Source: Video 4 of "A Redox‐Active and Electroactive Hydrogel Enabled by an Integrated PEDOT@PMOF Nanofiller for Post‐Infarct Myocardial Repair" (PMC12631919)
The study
The authors make an alginate hydrogel carrying a cell-adhesion peptide (T16) and a nanofiller, PEDOT@PMOF: a manganese-porphyrin metal-organic framework coated with polydopamine and the conductive polymer PEDOT. They test it on cultured cells and in a rat infarction model, comparing it with hydrogels lacking some of these components.

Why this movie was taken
It belongs to a set of four (Videos S1-S4) of calcium imaging in cardiomyocytes isolated from neonatal rat left ventricles and cultured in 2D on different hydrogels. Cells are loaded with the calcium indicator Fluo-4 (green, brighter when intracellular calcium rises) and imaged by confocal microscopy. Single panel, one channel. The hydrogel is not labelled; from the video number it is probably the complete TAlg/PEDOT@PMOF gel, but this is unsure. Frame interval and scale are not given; many of the 30 frames are repeats (about 9 distinct).

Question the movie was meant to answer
How does the calcium signal change over time in cardiomyocytes on this hydrogel, and how do the changes in different cells of the field relate to each other?

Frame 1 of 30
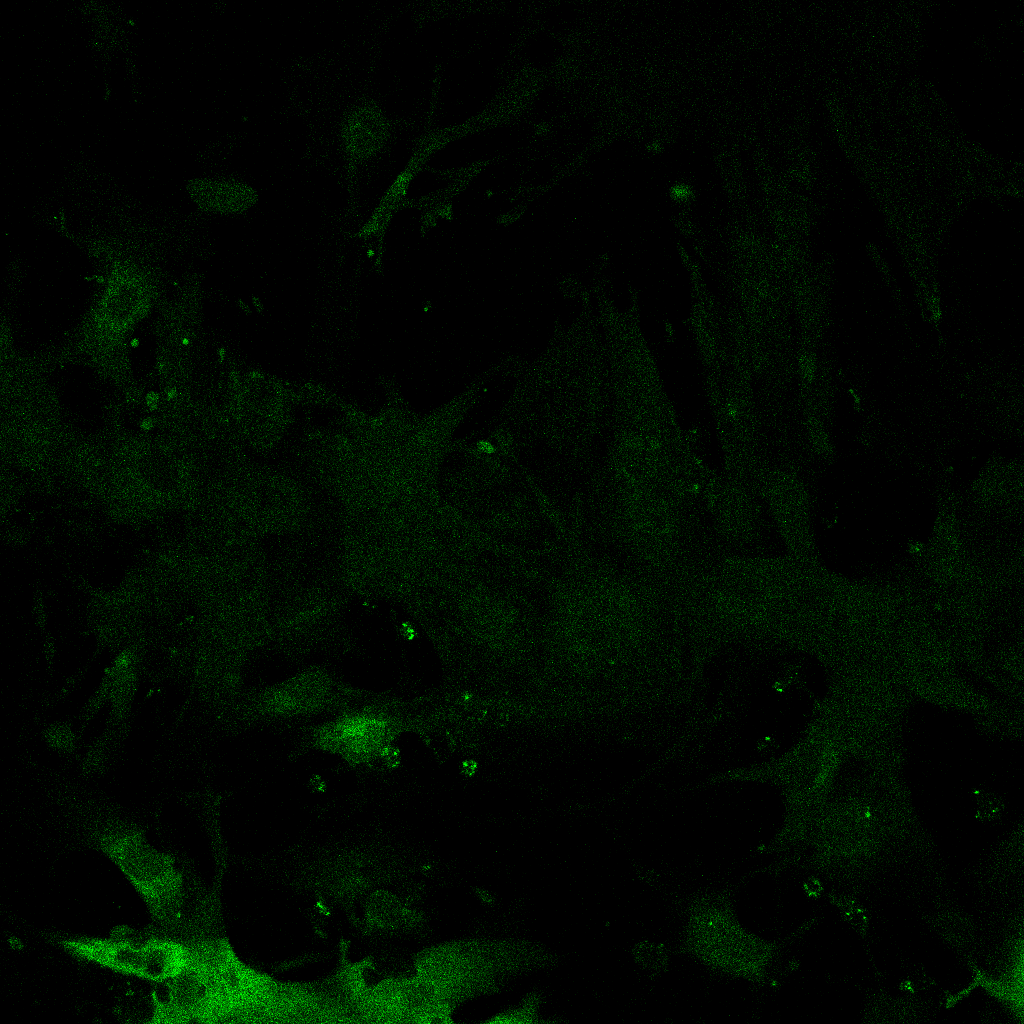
Neonatal rat ventricular cardiomyocytes have spread on the hydrogel into a branching, partly confluent sheet with cell-free gaps, and spindle-shaped cells at its edges may be fibroblasts, which commonly accompany such cultures. In cardiomyocytes generally, an action potential opens L-type calcium channels, and the entering calcium triggers further release from the sarcoplasmic reticulum through ryanodine receptors. The calcium drives contraction until SERCA and the sodium-calcium exchanger clear it. Gap junctions pass depolarization to neighbours, so a well-coupled sheet fires almost together. Fluo-4 reports the resulting cytosolic calcium, and the movie tests whether cells on this gel, probably the conductive one, rise and fall in step.

Most of the sheet has low, fairly even Fluo-4 signal, consistent with diastole, when calcium is stored or extruded. Near the end of the scan a beat probably begins: the lower-left group turns bright along one level line that cuts through continuous cells, and a cell at the lower right edge brightens too. Since the image is built line by line, such a line marks a moment in time and not a cell boundary. A single cell just above the group is bright although it was scanned before that line, so it may hold high calcium or more dye. Small bright puncta are probably dye trapped in organelles or in dying cells. With only the last lines active, coupling across the sheet remains untested.

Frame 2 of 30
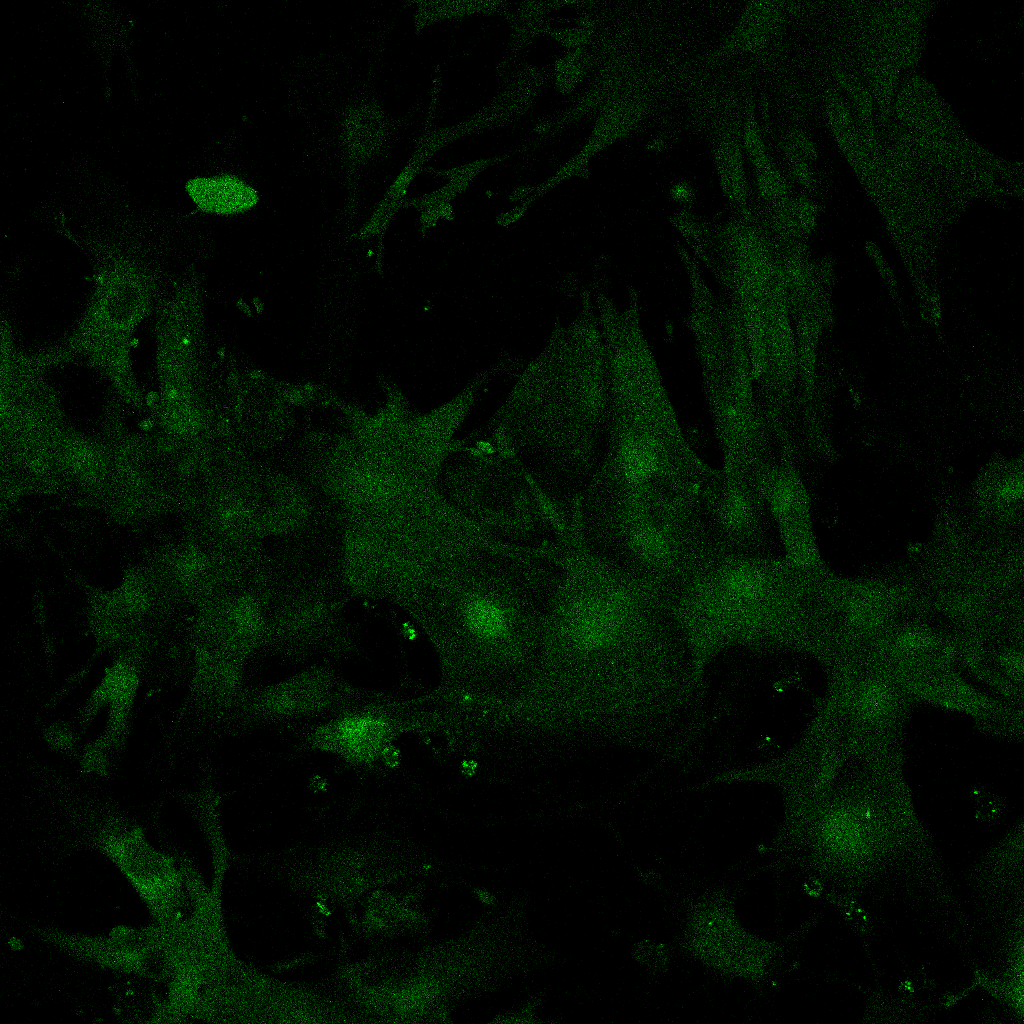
Calcium is now raised across much of the connected sheet. Fluo-4 brightens in the centre, the right-hand branches and the elongated upper-right cells, which probably means depolarization has spread through gap junctions and triggered sarcoplasmic reticulum release in many cells. The lower-left group has dimmed sharply, so extra dye alone cannot explain its earlier brightness; its transient is being cleared, probably by SERCA and the sodium-calcium exchanger. The single bright cell just above it barely changes, favouring sustained calcium or heavy dye loading.

Rounded bright centres within the sheet cells are probably nuclei, where calcium typically decays more slowly than in cytosol (PMC4405540), or thicker perinuclear regions. The isolated oval cell also brightens strongly, to about four times its earlier signal, despite no visible contact with the sheet, so it may fire independently or follow through a thin process.

The opposite changes fit one shared beat. The upper cells were scanned before its onset in the last frame and are now seen early in the decline, while the lower cells, scanned a full pass after they rose, have had longer to clear. No onset line crosses this scan. Shared activation is supported, but conduction delay and direction are not established.

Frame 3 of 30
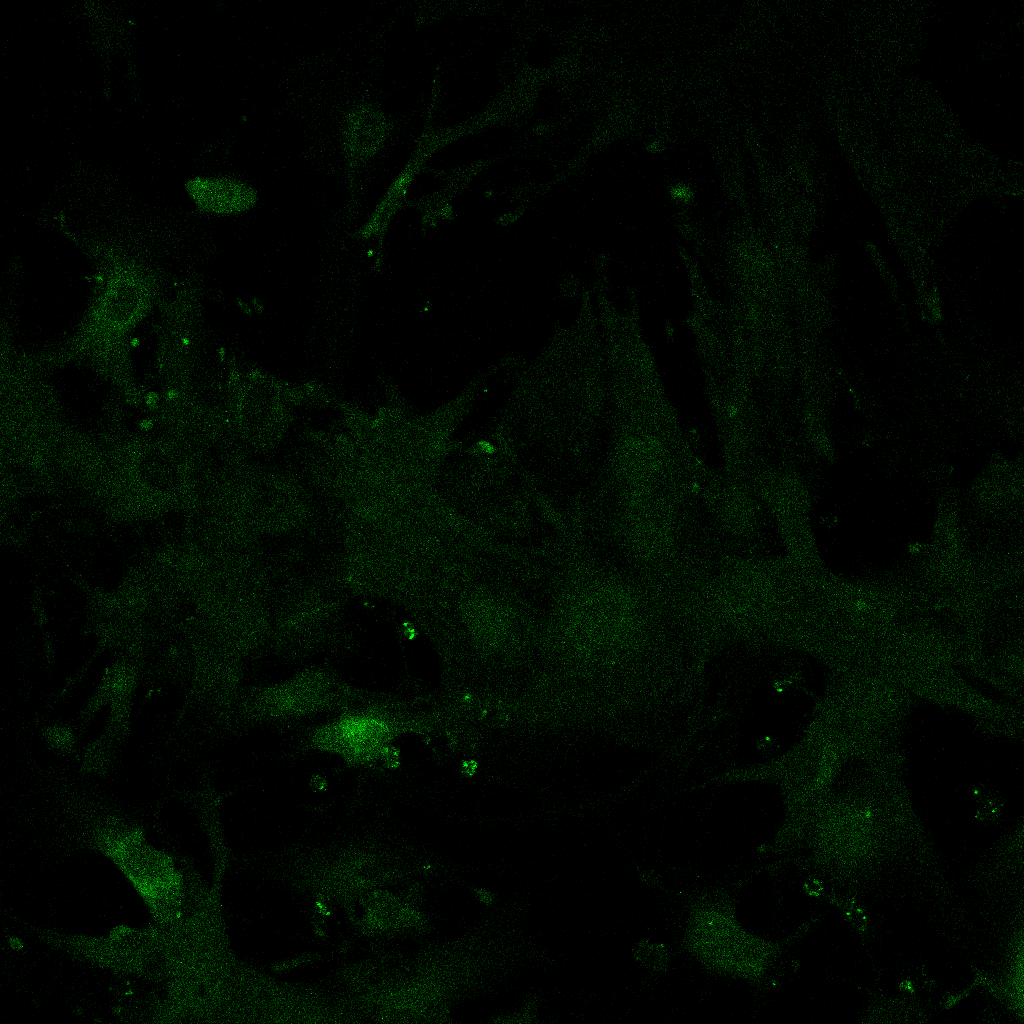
The sheet is returning toward diastole, probably as SERCA refills the sarcoplasmic reticulum and the sodium-calcium exchanger exports the remainder. Fluo-4 falls together through the central cells, right-hand branches and elongated upper-right cells, leaving a dim, even signal much like the first frame. This shared fall strengthens the case for a coordinated beat, but with an unknown frame interval neither decay rate nor cell-to-cell delays can be read.

The bright centres have nearly vanished, so thickness alone cannot explain them; they were probably nuclei whose calcium lagged behind the cytosol, placing the previous frame partway down the transient.

The isolated oval cell dims too, though it stays at about twice its first-frame signal, so it may share the sheet's rhythm through an unseen contact and clear calcium more slowly, or match it by chance. The ring-nucleus cell at left and a slender branched upper cell also dim, so both probably took part in the beat. Only the single bright cell at lower left holds steady and does not follow it.

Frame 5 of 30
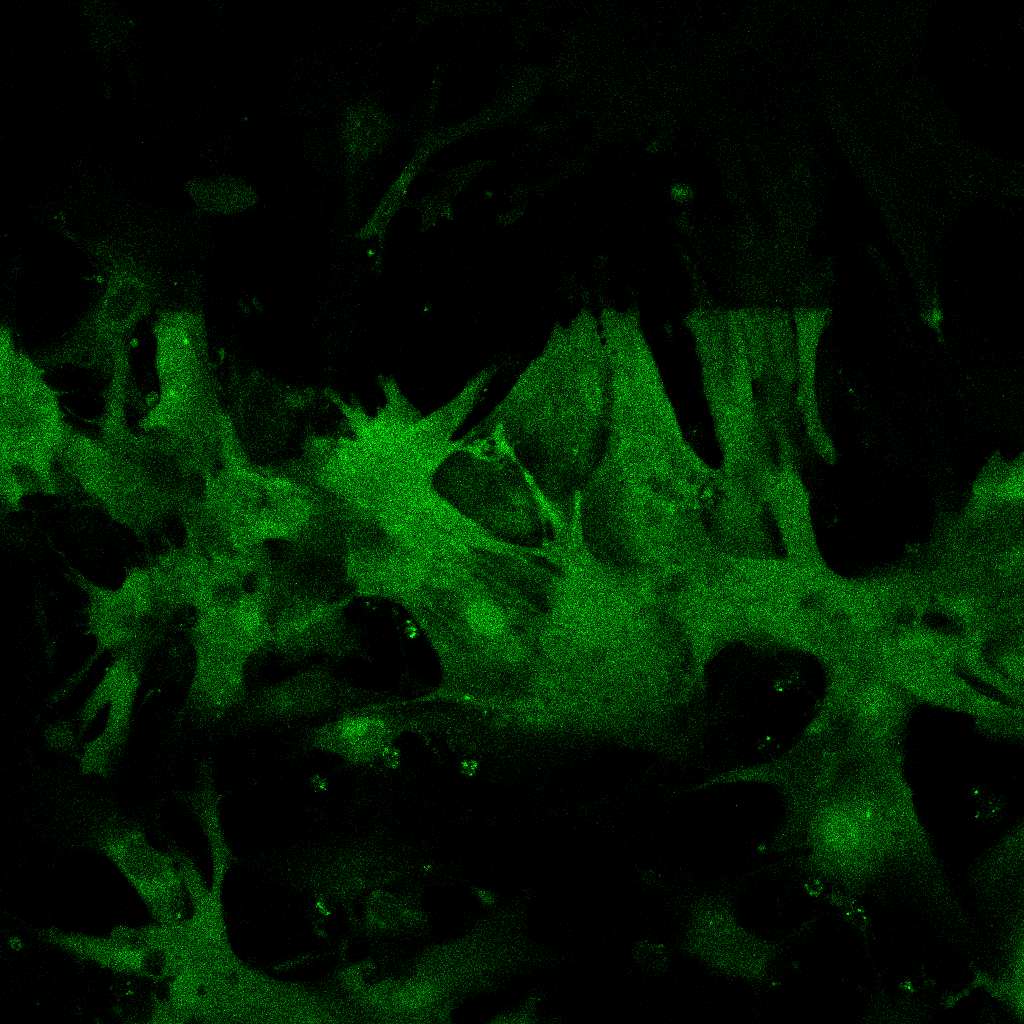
After a scan of rest in frame 4, the sheet fires a new beat partway through this scan, and its cells switch on almost together. Fluo-4 jumps along one straight horizontal line that cuts through the elongated upper-right cells and coincides with the onset in the central and left-hand cells. No cell boundary runs that way, so the line marks a moment: lines scanned earlier caught diastole, later ones the transient. Activation therefore spread across the connected cells within about ten of the 1,024 scan lines, roughly one percent of a scan, fitting rapid gap-junction conduction and near-simultaneous sarcoplasmic reticulum release.

The rise is abrupt, while the dimmer signal lower in the field probably includes slower calcium removal. Rounded bright centres stand out there, supporting lagging nuclei.

An oval patch in the firing centre, outlined by bright processes, looks dark only beside its neighbours: its signal rises almost fivefold over rest, close to theirs. It is probably a thin or lightly loaded myocyte that fires with the sheet, or a dim cell over firing ones. The ring-nucleus cell rises only slightly past the onset line, as a fibroblast or weakly coupled cell might.

The gel's contribution cannot be judged without controls.

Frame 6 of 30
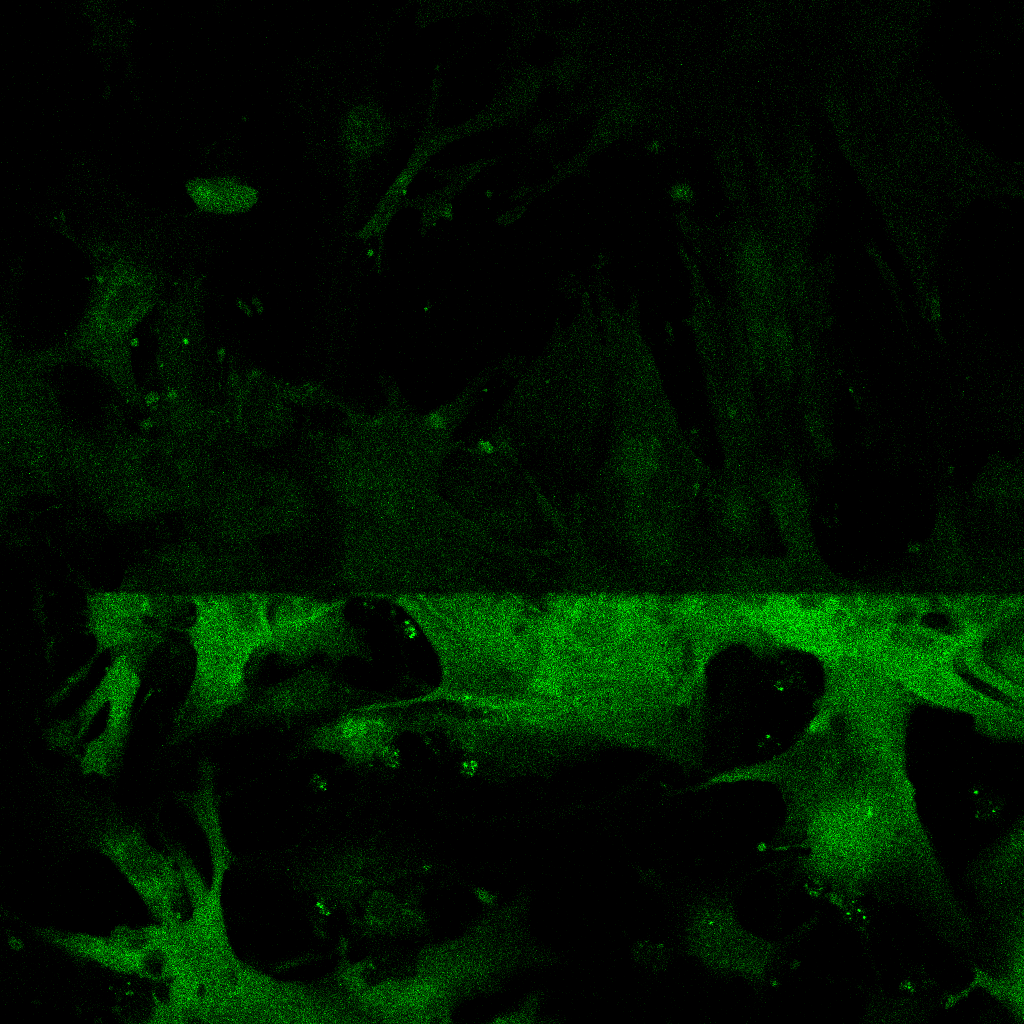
The sheet has relaxed and then fired another beat, again almost as one unit. The central and elongated upper-right cells have returned to diastolic Fluo-4 levels, probably through SERCA and sodium-calcium exchange. A new rise begins lower in the scan along one sharp, level line from the left-hand cells to the right edge. Repeating this behaviour strengthens the case for tight electrical coupling, though delays shorter than a few scan lines remain hidden. If these scans are consecutive, the beats are roughly one and a quarter scan durations apart.

Just after onset, cytosolic calcium is high and even, hiding the rounded centre that stood out in a central cell when it was scanned later in its transient. This fits a nucleus lagging behind the cytosol.

The isolated oval cell is brighter although it was scanned before this onset, while the upper sheet rests. It either fires independently or clears the previous beat's calcium slowly.

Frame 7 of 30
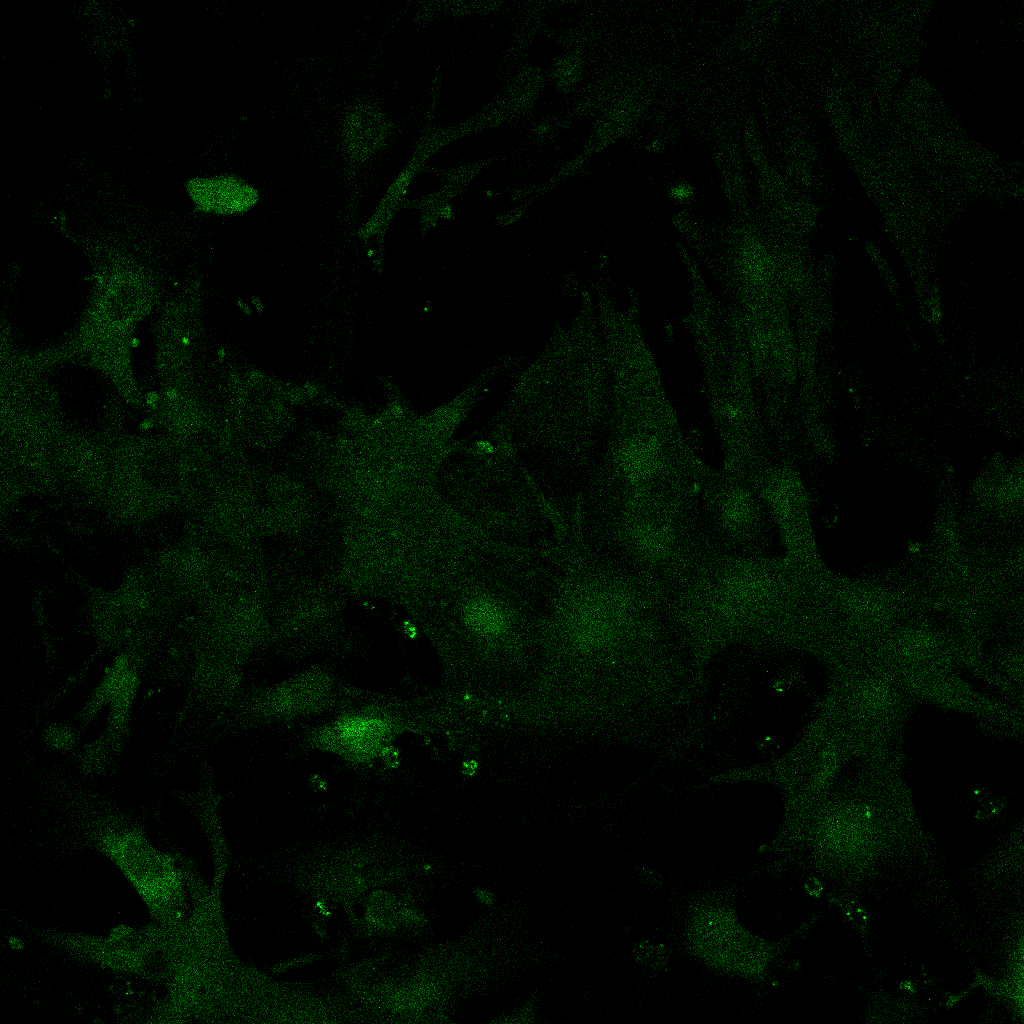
The sheet has finished its beat and is back near diastole, probably because SERCA and sodium-calcium exchange have removed most of the released calcium. Fluo-4 falls together across the central and right-hand cells that were just firing. The upper cells, scanned sooner after this beat than in the last frame, are slightly brighter, as an unfinished decay predicts. Faint rounded centres reappear in several central cells, again fitting nuclei that lose calcium late.

No onset line crosses this scan. The sheet has now gone at least 1.4 scan durations without firing, longer than the roughly one and a quarter between its last two beats. The residual signal falls on the decay seen after earlier beats, which fits consecutive scans, so the rhythm itself probably varies.

The isolated oval cell brightens again and does not simply stay bright: like the upper sheet, it was scanned sooner after a beat than in the last frame. It therefore probably follows the sheet's rhythm and clears calcium more slowly. The single bright cell at lower left and a cell bordering the central sheet keep a constant signal, suggesting sustained calcium or heavy dye loading.

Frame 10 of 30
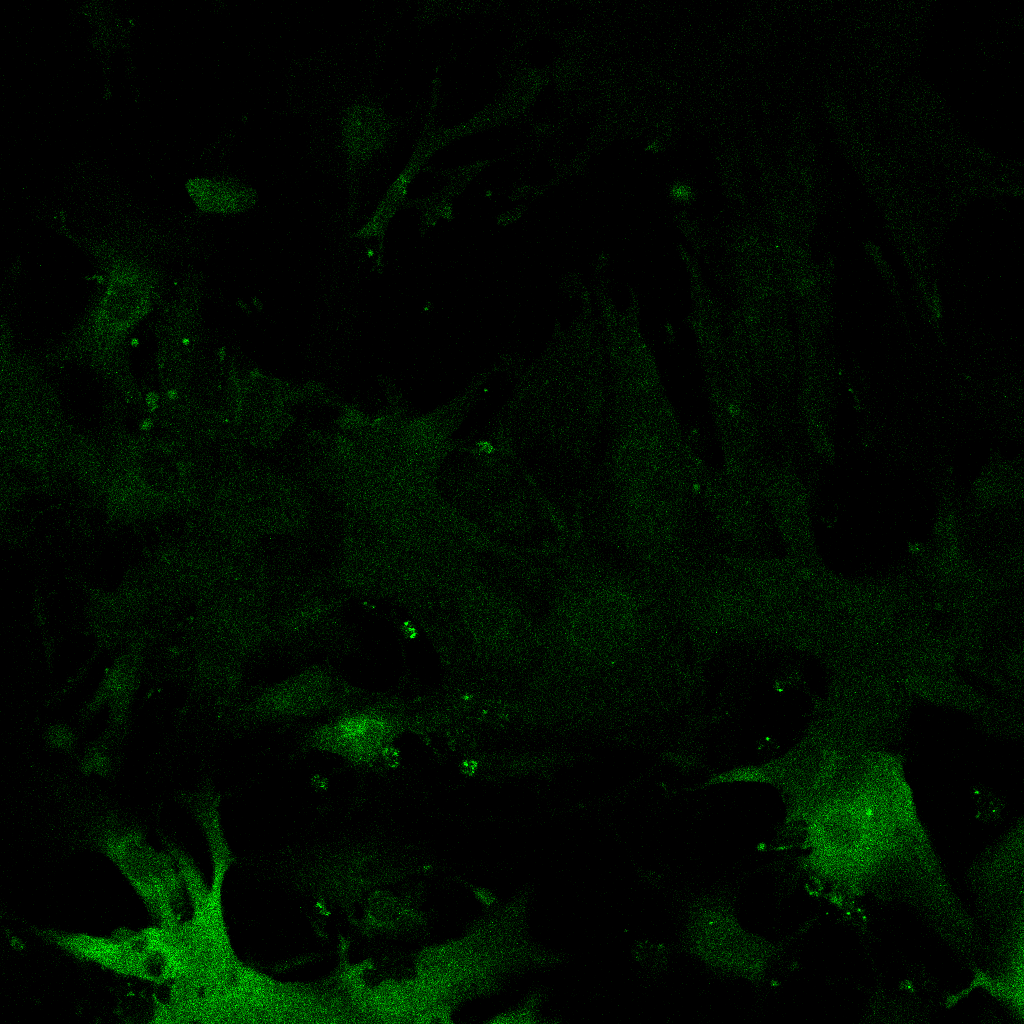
The sheet has rested through frames 8 and 9 and is now firing again, with separate cell groups rising in the same scan. This beat comes about 4.2 scan durations after the last, over three times the gap between the two before it, so the rhythm is irregular. The central and elongated upper-right cells sit at diastolic Fluo-4 levels, their calcium probably restored by SERCA and sodium-calcium exchange. Lower down, the right-hand branch brightens abruptly partway through one continuous cell area, and the lower-left group is also strongly bright. Shared activation therefore probably reaches both sides, although a short delay on the left cannot be excluded.

The lower-right cell gives the clearest support for nuclear lag: its rounded centre, brighter than cytosol late in the last beat, is now darker than the flooded cytosol. In rat myocytes, calcium enters the nucleus from the cytosol mainly by diffusion through nuclear pores, with a delay (PMC6373492).

A smaller cell between these groups stays dim below the onset level, so it may be uncoupled or non-excitable. The isolated oval cell faded through frames 8 and 9, favouring slow clearance over sustained calcium. It now brightens slightly at one end before the sheet's onset, possibly a small local release from its own stores.

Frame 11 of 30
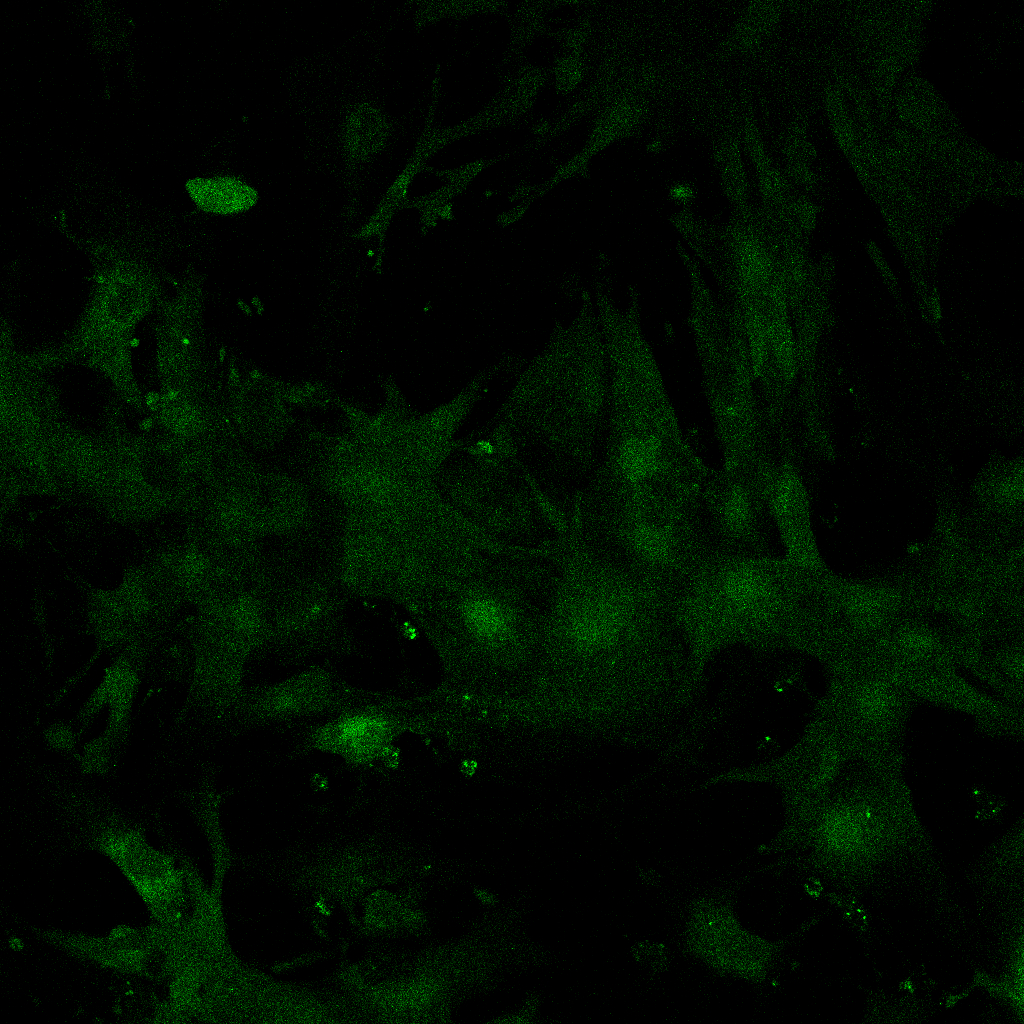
The sheet is now in the falling phase of the beat that began late in the previous scan. Fluo-4 is raised through the central and elongated upper-right cells, while the lower-left and lower-right groups, caught at onset before, have dimmed. No onset line crosses this scan, so one shared transient explains both changes: the upper cells had been scanned before it began.

The lower-right cell now reverses its contrast. Its rounded centre was darker than the calcium-flooded cytosol and is now brighter, as expected if SERCA and sodium-calcium exchange empty the cytosol while nuclear calcium leaves by slower diffusion. Similar centres stand out across the sheet. The single bright cell and the dim cell at lower right hardly change, so neither clearly joins the beat.

The isolated oval cell brightens again, more than doubling its signal, as it did in frame 2 after the first beat. This scan resembles frame 2 because both follow an onset near the end of the scan before, but it is a new beat: the sheet is dimmer here, as expected from an onset that came earlier in its scan and left more time for clearance. The oval cell has now brightened after each late-scan onset, which strengthens the case that it shares the sheet's rhythm.

